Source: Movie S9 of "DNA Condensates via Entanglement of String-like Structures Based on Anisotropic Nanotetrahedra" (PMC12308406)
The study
The authors assemble synthetic DNA tetrahedra (Tetra-motifs) with two long and two short sticky ends, join them with DNA linkers into condensates, and compare the physical properties of condensates made with different linkers, with or without ligation. There are no cells.

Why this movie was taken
It belongs to a set of three (S7 to S9), apparently one per condensate type, filmed to count particles in a microfluidic device. This one is probably the third type: Tetra-motif with long-sticky-end and short-sticky-end linkers, ligated (cross-linked). Diluted condensate flows by capillarity through an open, hydrophilic channel with traps designed for 10 µm particles; typical flow is about 5 mm/s. One field shows three parallel channels. Bright objects are condensate particles, imaged by confocal fluorescence with 473 nm excitation (DNA probably FAM-labelled). Frame interval and scale-bar length are not stated.

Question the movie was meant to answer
What do particles of this condensate do when they reach the traps, and how many stay or pass?

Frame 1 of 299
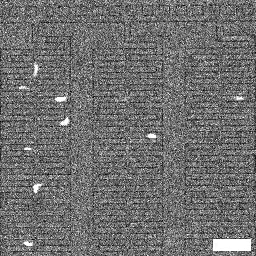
The material here is a synthetic DNA network. Base-paired strands fold into tetrahedral motifs, whose long and short sticky ends hybridise with linkers to join neighbouring motifs into micrometre-scale condensates. Without ligation, such a network can rearrange as sticky ends unbind and rebind. In this probably ligated version, sealed backbones should tie motifs together more permanently, so a particle would be expected to resist flow and fragmentation and recover its shape, rather than spread like a liquid. Capillary flow carries the particles into 10 µm traps, testing whether each one lodges, squeezes through or breaks.

At the start, condensates are already inside the device: seven distinct bright bodies occupy one outer channel, but only one clear body lies in each of the other two. The particles therefore arrived unevenly, perhaps because of chance loading, clumping or unequal flow. Several are not round: some are elongated across the channel, one is a narrow arc along it, and others are wedge-shaped or bent. They may be pressed into trap corners, or be irregular aggregates or fragments; motion during scanning could also stretch a moving particle. One frame cannot separate held from passing particles, so retention will be shown by which bodies keep their place.

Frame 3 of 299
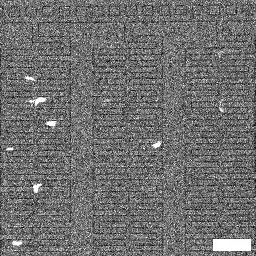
Flow is carrying most condensates along a serpentine whose row walls are broken at the channel midline by narrow tapered gaps, which must be the traps. One condensate in the crowded outer channel, seated at such a gap, stays put. The travellers step along the rows and change shape in two kinds of place. At an outer bend, the middle-channel body goes from lying crosswise to lengthwise to oblique. At the midline, the uppermost crowded-channel body goes from a lengthwise arc to lying crosswise one row lower, and a sparse-channel body becomes an arc as it reaches its own midline. So many of the odd shapes I first read as trap-corner contact or fragments are probably particles in transit through bends or gaps. Their reshaping without visible breakup fits a cohesive, compliant DNA network, but reorientation or scan distortion could contribute.

The stationary, bent body keeps its place and roughly its form, making it the best candidate for a trapped particle, though adhesion could also hold it. Upstream and downstream of it, neighbours still move, so the channel is not blocked. Higher up, a small dim particle reaches the midline and next appears one row lower, probably through a gap, beside a larger one; they now touch or overlap, which is not yet evidence of fusion.

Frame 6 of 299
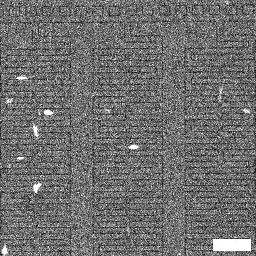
The condensates keep flowing as separate bodies, and the contact I flagged last time did not become fusion. The small dim particle parts from its larger neighbour and runs outward along its row, while the larger one turns lengthwise in the midline gap, drops to the next row and heads back toward the wall it came from. Having bent in the gap, it is a compact oval again at once. A smaller particle lower down recovers in the same way after a true bend at the outer wall. Such recovery fits a cohesive, elastic network whose ligated links would probably resist rearrangement, but scanning a moving particle could mimic some of it, and brief contact cannot prove that ligation prevented fusion.

Every gap and bend takes particles in the same overall direction, so the held body has travellers upstream and one downstream. It has not moved, yet the downstream particle still advances, so flow persists past it. The uppermost condensate creeps along at roughly half its neighbours' pace, perhaps from wall friction or weaker local flow. So far only one body is clearly retained.

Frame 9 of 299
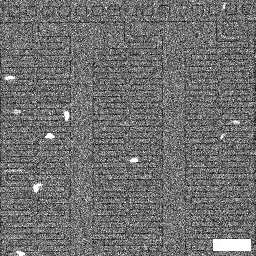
Flow is splitting condensate behaviour by route. In the sparse outer channel, a thin, dim condensate travels lengthwise straight down the midline, through one gap after another, instead of sweeping along the rows. In the crowded channel, large bodies take the outer loops and become compact again. These networks therefore either pass the traps or go around them without visible breakup, and those crossing at the midline must be soft, thin or suitably oriented, though scan distortion could add to the thinning.

The bent body remains fixed at its midline gap, strengthening the case that it is lodged in a trap. Just upstream, a small particle elongates as it drops through the gap above, then becomes a faint streak in the loop that follows. That loop's dividing wall has no midline gap, so it must carry all of the channel's flow. The particle probably sped up and smeared there; stretching or fragmentation is unproven.

The uppermost condensate, which I called slow, is now speeding up toward the outer bend, so it is not being captured. New particles enter the sparse channel from upstream. Only one body is clearly retained.

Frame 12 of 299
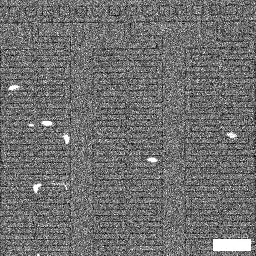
The occupied trap now behaves like a plug with a bypass. The fast, thin particle leaves the undivided loop, smears across the held condensate's upstream face and goes on into the loop on the far side, where it is now at the opposite wall; neither body visibly breaks. With its direct gap filled, flow has to go around. In related resistance-based traps, flow in the bypass also rises once a site is occupied [PMC9416254]. The particle was already fast before reaching the plug, however, so the undivided loop just upstream, its small size and the diversion can all contribute to its speed.

Elsewhere the gaps are open. In the crowded channel, the small dim particle tilts at the midline and drops to the next row without going around the outer bend, overtaking a larger condensate that took the loop. It squeezes through, or may be small enough to slip through with little deformation. Larger bodies advance steadily and more slowly.

In the sparse channel, two particles converge at the midline and only one brighter, compact body remains; they may have joined or overlapped, or one may have left unseen. Still only one condensate is clearly retained.

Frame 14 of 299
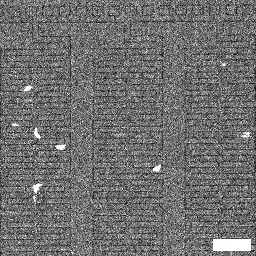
The network is compliant enough to go through an open gap whole. In the crowded channel, a large condensate tilts at the midline, then becomes narrow and bent lengthwise as it enters the gap. Ligated links probably keep its motifs connected while the network deforms, though reorientation or scan distortion may exaggerate the thinning. The smaller, dimmer particle just ahead passes this gap's mouth and continues along its row toward the outer bend. So size alone does not choose the route, as I implied last time; local flow and entry position probably matter too.

The held condensate stays put, with only a slight outline change. A thin signal appears just downstream of it at the midline. This is the fast particle, which returned along the row below the held body and is now entering the next gap, so it has circled the plug without taking any visible piece of it.

Elsewhere, the middle-channel body rounds its outer bend intact. The sparse-channel body looks striped as it moves outward, probably from scanning rather than breakup. Only one condensate is clearly retained.

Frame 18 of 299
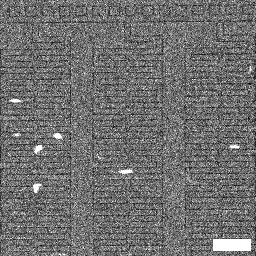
The ligated condensates are being reshaped by the gaps and then recovering, as expected of an elastic network. In the crowded channel, the large body that was bent in the gap emerges as a compact oval and moves along the next row. The uppermost condensate then does the same: it becomes a thin arc at the midline and is a compact spindle as it heads back outward. Sealed links probably hold the motifs together while flexible DNA segments yield, though scanning may exaggerate the thinning. Another large body now tilts at the midline, while the small dim one takes the outer bend, further evidence that size alone does not set the route.

The fast particle below the held condensate races lengthwise down the midline and out of view, several times faster than its neighbours. It goes straight through successive gaps, so these are open and carry strong flow, and the held body is unchanged.

The middle-channel body lengthens crosswise as it crosses the midline. It has reached the loop with no gap, where the undivided flow probably speeds and smears it; no captive is needed for that. The striped sparse-channel body rounds its bend as one piece, supporting a scanning effect. Still only one is clearly retained.

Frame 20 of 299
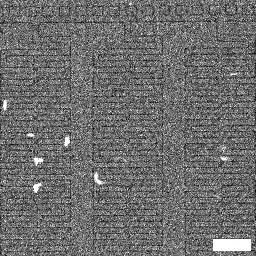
The trap gaps are letting compliant networks through while their ligated links probably keep the motifs together. In the crowded channel, the large body that was tilting at the midline narrows lengthwise in the gap, then emerges whole as a broad wedge with a short tail pointing downstream. It resembles the held body's outline and may be nosing into the next gap; whether it stops there will show if it is captured. The held body itself has not moved.

The sparse-channel body arches at the midline and then drops into the next row, smaller and brighter, with a faint signal behind it. That could be a trailing tail or a shed fragment, but scanning a fast-moving body could also split it.

Other bodies take the loops: two in the crowded channel turn lengthwise at opposite outer bends, and the long middle-channel body curves into an arc around its bend, with a very faint particle following a row behind. Still only one condensate is clearly retained.

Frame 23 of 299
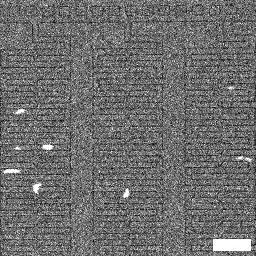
The wedge-shaped condensate in the crowded channel was not captured. It narrows and bends through the midline gap, then runs outward along the next row as an elongated rod that is still whole. This again suggests a network soft enough to squeeze through without visible breakup. The rod lies in the loop without a gap and moves about three times faster than bodies in ordinary rows, so fast motion during scanning probably lengthens it. The small dim particle likewise drops through a gap, moving ahead of a larger condensate that took the loop.

The middle-channel condensate races along the same undivided loop of its own channel, then turns lengthwise at the midline and slows sharply. It has met the first gap below that loop, where the flow divides again and the network must fit through, making it a new candidate for capture, but it still advances slightly.

In the sparse channel, the trailing signal catches up and becomes a second distinct body, travelling outward with its partner at nearly constant spacing. That weakens my scan-splitting explanation: they may be the two particles that converged earlier, a fragmented pair, or lobes joined by a thin tether. The original held condensate remains the only clear retention.

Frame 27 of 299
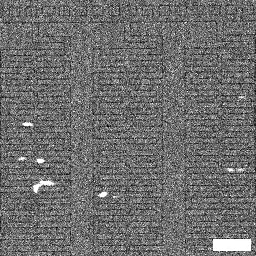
The occupied trap diverts a large condensate and brings it into contact with the held one. In the crowded channel, the former rod rounds the outer bend, returns inward as a compact oval, reaches the held body and slides across its upstream face. Their signals still join, so adhesion or fusion cannot be excluded, but the newcomer's continued movement suggests it is bypassing the plugged gap. The held body resists this push without visibly shifting.

Open gaps upstream remain passable: two large condensates turn lengthwise or bend through them, then become compact again, consistent with elastic recovery. One thereby gets ahead of the small dim particle, which took the loop.

The middle-channel condensate was not captured; it leaves the midline as an oval and drifts steadily outward. A faint speck follows it, probably the trailing particle seen earlier, though a shed fragment is possible. The sparse-channel pair rounds its bend one after the other, favouring two bodies over scan-splitting. Only the original retention remains clear.

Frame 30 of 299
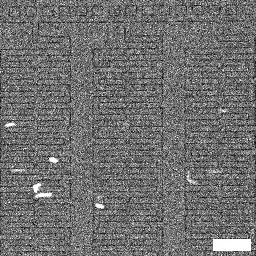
The plugged trap forces the large condensate around its full bypass, and the two bodies part cleanly. The newcomer leaves the held condensate's upstream face, bends around the outer turn and returns as a rod in the row beneath it. Their contact therefore produced no lasting adhesion or fusion, consistent with ligated networks that rarely exchange links, though the touch was brief. The newcomer outpaces large bodies upstream because it has come through two loops that carry all the flow: the one without a gap, then the one around the plug. The held body keeps its place and outline.

Open gaps still pass small material: the dim particle thins lengthwise through one at the midline, then streaks outward in the undivided loop, while its larger neighbour, in an ordinary row, creeps toward its own bend. An upper sparse-channel particle also drops a row at the midline.

The sparse pair spreads apart as its leader reaches that channel's undivided loop first and accelerates there, although no captive is present. The growing separation makes my thin-tether idea unlikely. The middle-channel body rounds its bend and becomes compact again, its faint follower behind. One clear retention remains.

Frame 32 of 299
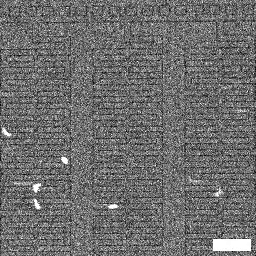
Flow sends the newcomer from the bypass straight into the next open gap, the one directly below the plug. The former rod runs back to the midline, turns lengthwise just below the held condensate, then slides downstream as a narrow, slightly bent body. It slows sharply on entering, as expected if its ligated network must deform to fit and the open gap again shares the flow. It is a capture candidate, but it still advances, and earlier bodies in this pose got through.

The small dim particle now repeats the route. It rounds the outer bend of the undivided loop and streaks inward to the held body, far faster than the large neighbour drifting outward upstream. It has not yet reached the plug's own bypass, so this speed comes from the loop that has no gap rather than from the plug.

In the sparse channel, the pair's leader comes out of the same kind of loop, reaches the midline and drops toward the next row as an irregular, brighter body, while its follower is still rounding the bend. That confirms two independent particles. The middle-channel condensate moves inward with its faint follower now close behind, possibly touching. Only the original body is clearly retained.

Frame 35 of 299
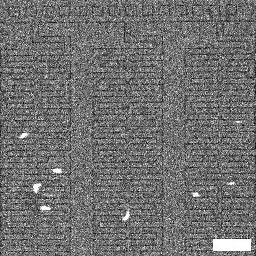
Flow, rather than particle size, now looks like the main control on speed. The newcomer was not captured: it clears the gap below the plug, regains a compact crosswise form and then creeps along the next row. The same condensate raced through the undivided loop and the plugged one, and slowed where an open gap shares the flow. Bodies in rows beside open gaps move at about a third of the pace seen in undivided loops, so the open gaps probably take most of the flow. The small dim particle fits this. It streaks across the held body's upstream face, arcs around the outer bend and heads back inward beneath it, while larger neighbours upstream only inch along. The held body withstands this second passer with no visible shift or loss.

In the middle channel, the condensate turns lengthwise at the midline and narrows into a bent form whose leading end hooks into the next row, as if a compliant network were squeezing through. Its faint follower is no longer separate; it may be attached, overlapping or unseen.

The sparse pair takes different routes: the leader, having dropped through, moves steadily outward, while the follower crosses the midline into the loop and slows. One clear retention remains.

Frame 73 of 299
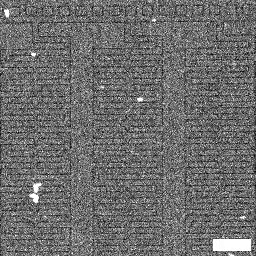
Retention in the crowded channel has risen from one condensate to three, building a clog. The large body upstream of the plug drops through the gap above, races around the undivided loop and the plug's bypass, turns compact in the gap directly below the plug (frame 47) and stops. The newcomer had passed that same gap, so the network's size, stiffness or entry pose probably decides capture.

The uppermost condensate follows the same route ten frames later. It smears as it streaks past the original plug and around the outer bend, then comes back along the row beneath and stops against the second captive (frame 57), adding a side lobe that doubles the captive's apparent area and then holds steady. No escaping body follows, so this third condensate has lodged there, across the mouth of a gap that was already filled. Unlike the earlier brief contact, this one lasts; compression, adhesion or bridging between sticky ends could hold it, and fusion is unproven.

The newcomer and the small dim particle leave downstream, as do the middle-channel body and the sparse pair. Small condensates now enter from upstream and still advance in the crowded and middle channels, but none has yet tested the enlarged clog.

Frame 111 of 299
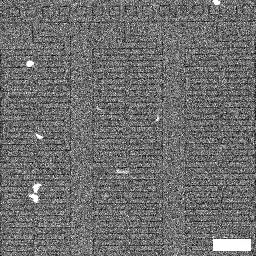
The clog holds, and the channel still carries flow. All three captives keep their positions and outlines, with no visible addition or loss, so the third body's contact has now lasted more than fifty frames. The small condensate upstream advances row by row at about the pace of the middle channel's travellers. Bypass loops therefore probably keep overall resistance low, although speeds vary too much to exclude modest slowing.

A larger condensate creeps along the inlet, turns lengthwise to enter the crowded channel, then becomes broad and lobed near the midline. It rounds the outer bend and is compact again, again consistent with a compliant, ligated network. Size and shape make it a serious candidate for capture, but neither newcomer has reached the clog.

In the middle channel, the brighter particle descends compact until it crosses the midline into the loop without a gap, where it becomes a dim streak. The undivided flow probably speeds and smears it; its continuous path gives no sign of breakup. The sparse channel retains nothing; another sizeable body arrives upstream.

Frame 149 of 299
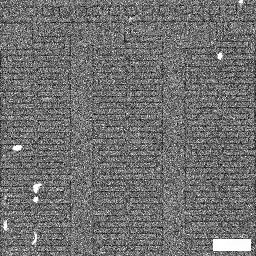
The clog partly comes apart: the third condensate's contact proves long-lived but reversible. The small condensate speeds around the undivided loop and the plug's bypass, sweeps over the second and third bodies on its way across the midline, and three frames later the third peels away along the row (frame 137). Both then pass the next gap and continue downstream as separate bodies. The passer's push, or the pressure change as it went by, probably dislodged the third, but one event cannot prove it. The second captive is left with the same position and size it had before the third arrived, so the third left whole and had not fused. Ligation would favour that by limiting sticky-end exchange. The crowded channel now retains two.

The sparse channel makes its first clear capture. Its sizeable newcomer races along the undivided entry row, reaches the very first midline gap and lodges there in one step (frame 122), compact and without visible drift. Size or entry pose may explain why it lodges where others passed.

The larger crowded-channel condensate descends intact, still upstream of the clog. The middle channel's streak passes lengthwise near the outlet and disappears from view; nothing is retained there.

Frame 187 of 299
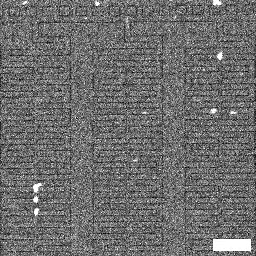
The occupied traps pass a large condensate on until it reaches an open gap, and there it lodges. The large crowded-channel condensate comes down intact, touches the first captive's upstream face and separates cleanly, then brushes over the second captive in the row below without dislodging it. It rounds that trap's loop, turns lengthwise in the gap directly below the second captive and stays put. In related resistance-based traps, a filled site diverts flow through its bypass and delivers the next particle to the next empty site [PMC9416254]. The ligated network probably deforms enough to enter but not to pass. The crowded channel again retains three, now in successive gaps; "clog" was too strong, because these are separate bodies with working loops. The released condensate and the small passer leave downstream.

In the sparse channel, the captive holds while a small condensate streaks past its upstream face and travels on, with a second, thinner one following. Faint particles cross the middle channel without stopping. Several larger condensates are now arriving at the inlet, including an irregular, possibly aggregated one above the sparse channel.

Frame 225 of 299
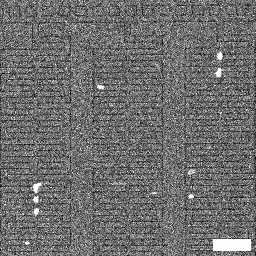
The ligated condensates keep accumulating in the sparse channel, where retention rises to two. The large irregular body from the inlet enters as a hooked, lobed mass, brushes over the first captive, rounds its loop, comes back crosswise in the row below, then bends into the very next gap and stops there (by frame 204), still slightly lobed. It sits at the downstream mouth of that gap, whereas other captives sit at the upstream side, which is why the pair looks more widely spaced. It may therefore have squeezed most of the way through before jamming. Filling the next open gap, as I suggested last time, holds here too. Its links probably hold it together while it wedges in, though minor shedding cannot be excluded.

All three crowded-channel captives stay seated while a small, fast condensate streaks to the first one, then runs through the loops around all three, switching sides at each captive. Unlike the earlier release, this passage dislodges nothing, so individually wedged networks resist such flow, and bypassing remains possible.

A larger condensate enters the middle channel, streaking before becoming compact again, and is still moving. The small sparse-channel pair continues downstream. Five condensates are now clearly retained: three, none and two.

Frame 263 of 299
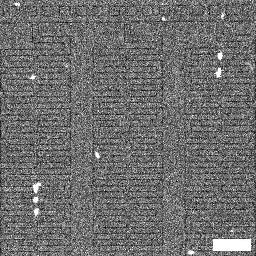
The five captured condensates all hold, with no new captures. Each probably stays wedged because its ligated network can deform into its gap, but the driving pressure is too weak to force it through. In the sparse channel, a small newcomer smears across the first captive's upstream face, loops around it, crosses between the two captives and is next a faint arc at the outer bend of the second one's loop. Neither captive shifts, so both filled traps divert traffic, first to one side and then to the other.

The middle channel still captures nothing. Its large condensate descends steadily, alternating between one outer wall and the midline and never entering the far half. Loops lie on alternate sides, so this path means it drops through every second gap and takes the loop around each gap between. A body dropping through gap after gap would instead run straight down the midline, as the thinnest particles do. It is therefore squeezing through some open traps whole and avoiding others, probably because the streamline it follows repeats the same choice. Its faint companions continue to the outlet.

In the crowded channel, the small bypasser is gone and a new condensate bends around an early turn, then becomes compact near the midline. One member of the sparse pair reaches the outlet; the other has probably left.

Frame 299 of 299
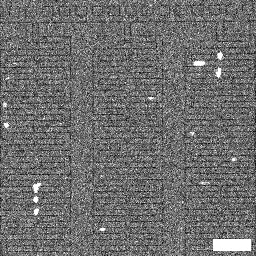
The five captured condensates stay seated to the end, so the filled traps hold them stably while the loops keep carrying traffic. Several small condensates get past both sparse-channel captives and three continue downstream. A thin signal briefly trails below the second captive; it is one of these passers, which has just come around that captive's loop and slips lengthwise through the next gap.

A much larger condensate then enters the sparse channel, brushes over the first captive without shifting it, rounds that captive's loop and ends stretched crosswise in the row between the two. The first trap, being filled, probably sent it around; its compliant ligated network survives the contact whole. The next gap is filled too, and the movie stops before showing whether it goes on around or sticks.

The large middle-channel condensate hooks at the midline, stretches briefly in the undivided loop, becomes compact again and nears the outlet intact, still on one side. A smaller newcomer travels the far half, so that route is open. Two crowded-channel newcomers follow a similar one-sided path without reaching the captives. The final tally is three, none and two: capture is stable but selective, and most condensates pass.

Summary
These condensates are networks of DNA tetrahedra joined by linkers, and ligation probably keeps motifs connected while the network deforms. Capillary flow offers each particle a midline gap or the loop around it; one loop in each channel has no gap and carries all the flow. At frame 1, seven bodies occupy one outer channel, and only one, already lodged, never moves. Through frames 3–35, other bodies turn lengthwise, narrow or bend at midline gaps (frame 14), then become compact again without proven breakup. Many stay on one side, passing every second gap and looping around those between. The occupied gap sends particles around its loop (frames 26–30).

Two more bodies then stop directly below the first captive, one in the next gap (frame 47) and one against it (frame 57). That third body peels away at frame 137, just after a small particle sweeps over it. By frame 174 another large condensate lodges in the following gap. The opposite outer channel captures one body at its first gap (frame 122) and a second at the next gap (by frame 204). The middle channel captures none. All five captives hold to frame 299 while other particles pass. Times are frame numbers because the interval is not stated.

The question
The movie answers this partly. What particles do at the traps is fairly clear: most pass, either through the gaps by changing shape or orientation (frames 14 and 35) or around the loops, and a few lodge. Five are held at the end: three in the crowded outer channel, none in the middle and two in the other outer channel. One additional captive was held for about 80 frames and released.

A passing fraction cannot be given reliably. Fast, dim particles smear and are lost between frames, some bodies were present at the start, and one large arrival is unresolved at frame 299. The two sister movies, probably the unligated and the single-linker ligated condensates, hold nothing to the end in their visible traps. In each, one large body sits in a gap for about 12 or 18 frames and then squeezes out. Moving bodies there are typically no smaller. This fits a stiffer network in the doubly linked type, but with one movie each it cannot separate linker, ligation, particle size and driving pressure.

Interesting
First, the third condensate stayed in contact with another captive from frame 57 to 137 and left without changing that captive's size or position, so the two had not fused. Ligation may leave few free sticky ends to bridge particles. Confidence is high for no fusion and low for the cause. Two-colour condensates, with and without ligation, held in contact for set times would test this.

Second, the same gap passed one large condensate (frames 31–33) and later held another (frame 47). Particles may differ in stiffness, or ligation may be uneven, but size and entry pose also vary. I have low confidence in stiffness. Measuring size and modulus of individual particles before trapping would separate these.

Third, particles move about three times faster in the loop that has no gap than in rows beside open gaps, even in channels with no captive, so most of the flow probably goes through open gaps. Filling a gap should then push this flow into its loop, as simulated in related traps [PMC9416254], and later captives did lodge in the very next gap in both outer channels. Confidence is high for the speed difference and moderate for sequential filling, given few captures. Tracer beads before and after a capture, plus repeated loadings, would test it.

